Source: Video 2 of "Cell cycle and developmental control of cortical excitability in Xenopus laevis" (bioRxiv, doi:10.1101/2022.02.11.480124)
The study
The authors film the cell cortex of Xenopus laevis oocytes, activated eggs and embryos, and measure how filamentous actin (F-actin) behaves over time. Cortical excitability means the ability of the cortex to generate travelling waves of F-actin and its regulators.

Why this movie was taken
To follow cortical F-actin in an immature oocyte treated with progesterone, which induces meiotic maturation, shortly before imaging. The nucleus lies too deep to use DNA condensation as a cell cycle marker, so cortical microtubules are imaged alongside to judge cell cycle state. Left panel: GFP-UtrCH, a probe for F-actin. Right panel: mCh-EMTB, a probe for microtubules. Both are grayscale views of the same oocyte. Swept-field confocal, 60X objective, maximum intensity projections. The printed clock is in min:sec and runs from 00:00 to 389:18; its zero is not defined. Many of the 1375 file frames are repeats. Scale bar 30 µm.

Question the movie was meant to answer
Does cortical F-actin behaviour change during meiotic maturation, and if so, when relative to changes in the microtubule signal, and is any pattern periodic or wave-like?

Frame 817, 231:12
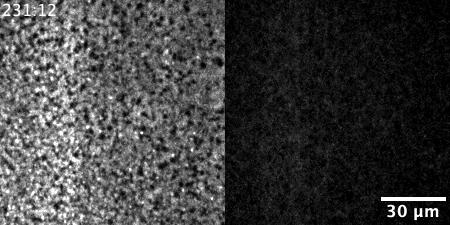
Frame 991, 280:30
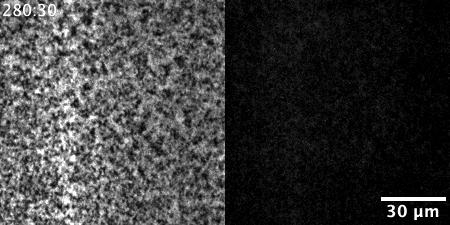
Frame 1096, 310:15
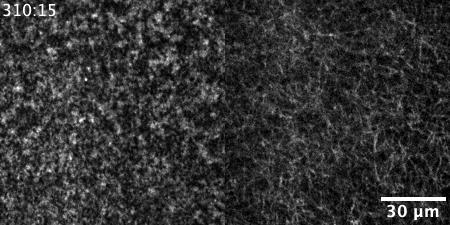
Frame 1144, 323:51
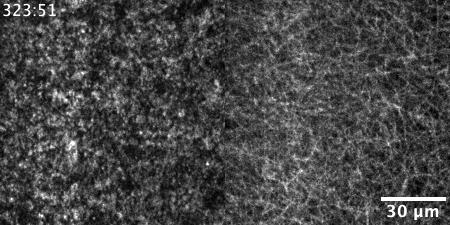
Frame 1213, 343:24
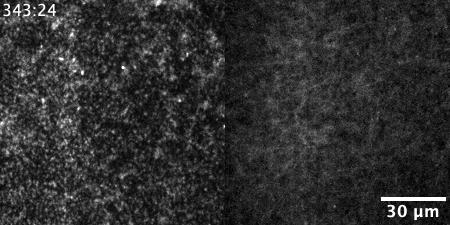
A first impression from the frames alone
M-phase exit crosses the cortex as a two-step sweep: F-actin falls, then microtubules regrow about six minutes later. Seen: the UtrCH drop crosses the field at roughly 20 µm/min between about 296 and 302 min. At 300:03 EMTB filaments are concentrated on one side, and they fill the field by 310, travelling the same way. Inference: one front of falling Cdk1 activity may reach two targets with different thresholds or delays. The F-actin fall is notable because in starfish the Cdk1 gradient at meiotic exit is linked to Rho-driven cortical contraction, whereas here the first visible cortical response is loss of F-actin signal.

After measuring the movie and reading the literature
Meiosis I exit sweeps across frog oocyte cortex
In the one frog oocyte filmed, as it left its first meiotic division, loss of cortical actin signal and then return of microtubules crossed the 105 µm view from one corner towards the other at about 20 µm per minute; whether other oocytes do this, and what drives it, is untested.

Limits first. This is one oocyte, one field and one meiosis-I exit. No other movie in the set shows that transition, and there is no z-stack, cell axis, Cdk1 sensor or perturbation.

What is seen. When this oocyte left meiosis I, UtrCH signal fell by 43%, and the fall travelled from top right to bottom left at 19.9 µm/min (CI 17.8-22.0, R2 0.85). Brightness jitters by 4.4% per frame, but a leading/trailing ratio cancels that and still moved 11 SD. Microtubules returned in broadly the same direction. Their half-rise trailed the half-fall of F-actin by 6.05 ± 1.46 min, in 35 of 35 tiles. The first reader's numbers hold.

Two corrections. Filaments reach 10% of their rise only 1.6 min after the F-actin midpoint, so the steps overlap. And F-actin is not first: the diffuse EMTB background falls about 4.8 min earlier. It also falls at mitotic exit in 2 of 2 activated oocytes. Its direction is less secure, as it is near black and its ratio test is not axis-specific.

Tilt is unlikely but not closed: actin detail does not blur, sharp filaments appear while UtrCH is low, and every band reaches one floor. Stretch is excluded as the main cause by texture tracking with a recovered control.

Meiosis-II entry runs roughly the other way at 44 µm/min, clean along the axis and flat across it. The corner that leaves first returns last (r = -0.70). A local gradient in cell-cycle timing would predict this, though two random directions would align this well about 15% of the time. Meiosis-I entry does not fit a fixed gradient.

Results against a general rule: F-actin did not fall before microtubule return in 0 of 2 exceptions to be found among activated oocytes; that is, both kept F-actin high until microtubules returned. An egg leaving meiosis II under ionophore first raised UtrCH about threefold (Fig. 2B). Fig. 3B''' shows wave occupancy declining after mitotic exit, so exit-linked decline is not itself new.

The source paper shows the drop and return in Fig. 1B but no front, speed or lag in what I read. The nearest known result is the starfish meiosis-I exit wave along a Cdk1 gradient; frog extract has a slow microtubule-return front. What remains is a frog oocyte case with F-actin probe loss leading. The sweep is real in these pixels; the two-threshold Cdk1 mechanism is inference. It is a new case of a known kind.

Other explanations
1. Cortex tilting or leaving the imaged depth (about 12%): the key test, z-stacks, cannot be run. For: single field, gently compressed cell, maximum projection, both EMTB background and UtrCH fall. Against: the falls are about 4.8 min apart; relative fine detail in UtrCH does not drop (fine/mid power about 0.06 before, 0.07-0.08 during); sharp filaments appear while UtrCH stays low; all bands reach one floor.
2. Dilution by cortical stretch (under 5%): a 43% fall needs about 75% areal expansion; measured divergence was at most about 0.5% per 1.7 min up to 306 min, mostly under 0.2%, and an imposed 6% was recovered as 5.7%. After 309 min the tracking is noisier (up to 2.3%).
3. Illumination jitter, bleaching, saturation (under 3%): jitter is field-wide and removed by the ratio; saturation under 1%.
4. Microtubule aster growth sets the front (about 15%): speed is like the aster growth of 22 ± 3 µm/min quoted in a check, but UtrCH falls before filaments arrive and filaments are short and scattered.
5. UtrCH loss reflects probe release, not filament loss: untested, not excluded.

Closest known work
Nearest: PMC5636809 (opened, passages): starfish meiosis-I exit crosses the oocyte as a contraction band at 42.4 ± 7.9 µm/min guided by a Cdk1-cyclin B gradient. Same: directed exit across an oocyte cortex. Different: contraction and RhoA there; F-actin probe loss without measurable strain here. It also says cell-cycle metachrony was already shown in Xenopus (citing Rankin & Kirschner 1997, Pérez-Mongiovi 1998; not opened).
PMC7755385 (opened): frog extract, slow microtubule return front (32 ± 6 µm/min) after a faster entry front. Different: extract, mitosis, no cortical actin.
PMC9206115 (opened): starfish; RGA-3/4 leaves the cortex between MI and MII.
PMC10918254 (opened): summarises the published source study; no meiosis-I sweep in passages read.
PMC6168559 (abstract only): mouse Cdk1 inactivation triggers cytoplasmic F-actin polymerisation.
Left as new: in one frog oocyte, UtrCH loss sweeping ahead of microtubule return, and roughly reversed MII entry.

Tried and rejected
Whole-pixel tracking without full fixed-pattern removal returned exact zeros and was discarded; repeated with movie-mean subtraction, subpixel fit and an imposed-dilation control, and unrelated times correlate near zero raw, so the texture is not camera pattern. EMTB mean-rise fit was poorer (R2 0.46) because the plateau keeps climbing. EMTB high-pass logistic fit used only 26 of 42 tiles. UtrCH at MII entry gave R2 0.19. Ratio tests on EMTB were not axis-specific for background fall or filament rise, and the MI-entry ratios shift equally along and across (11.7 SD), so they do not establish a direction. Nulls in activated oocytes are weak because waves and sparse filaments limit the tile maps.

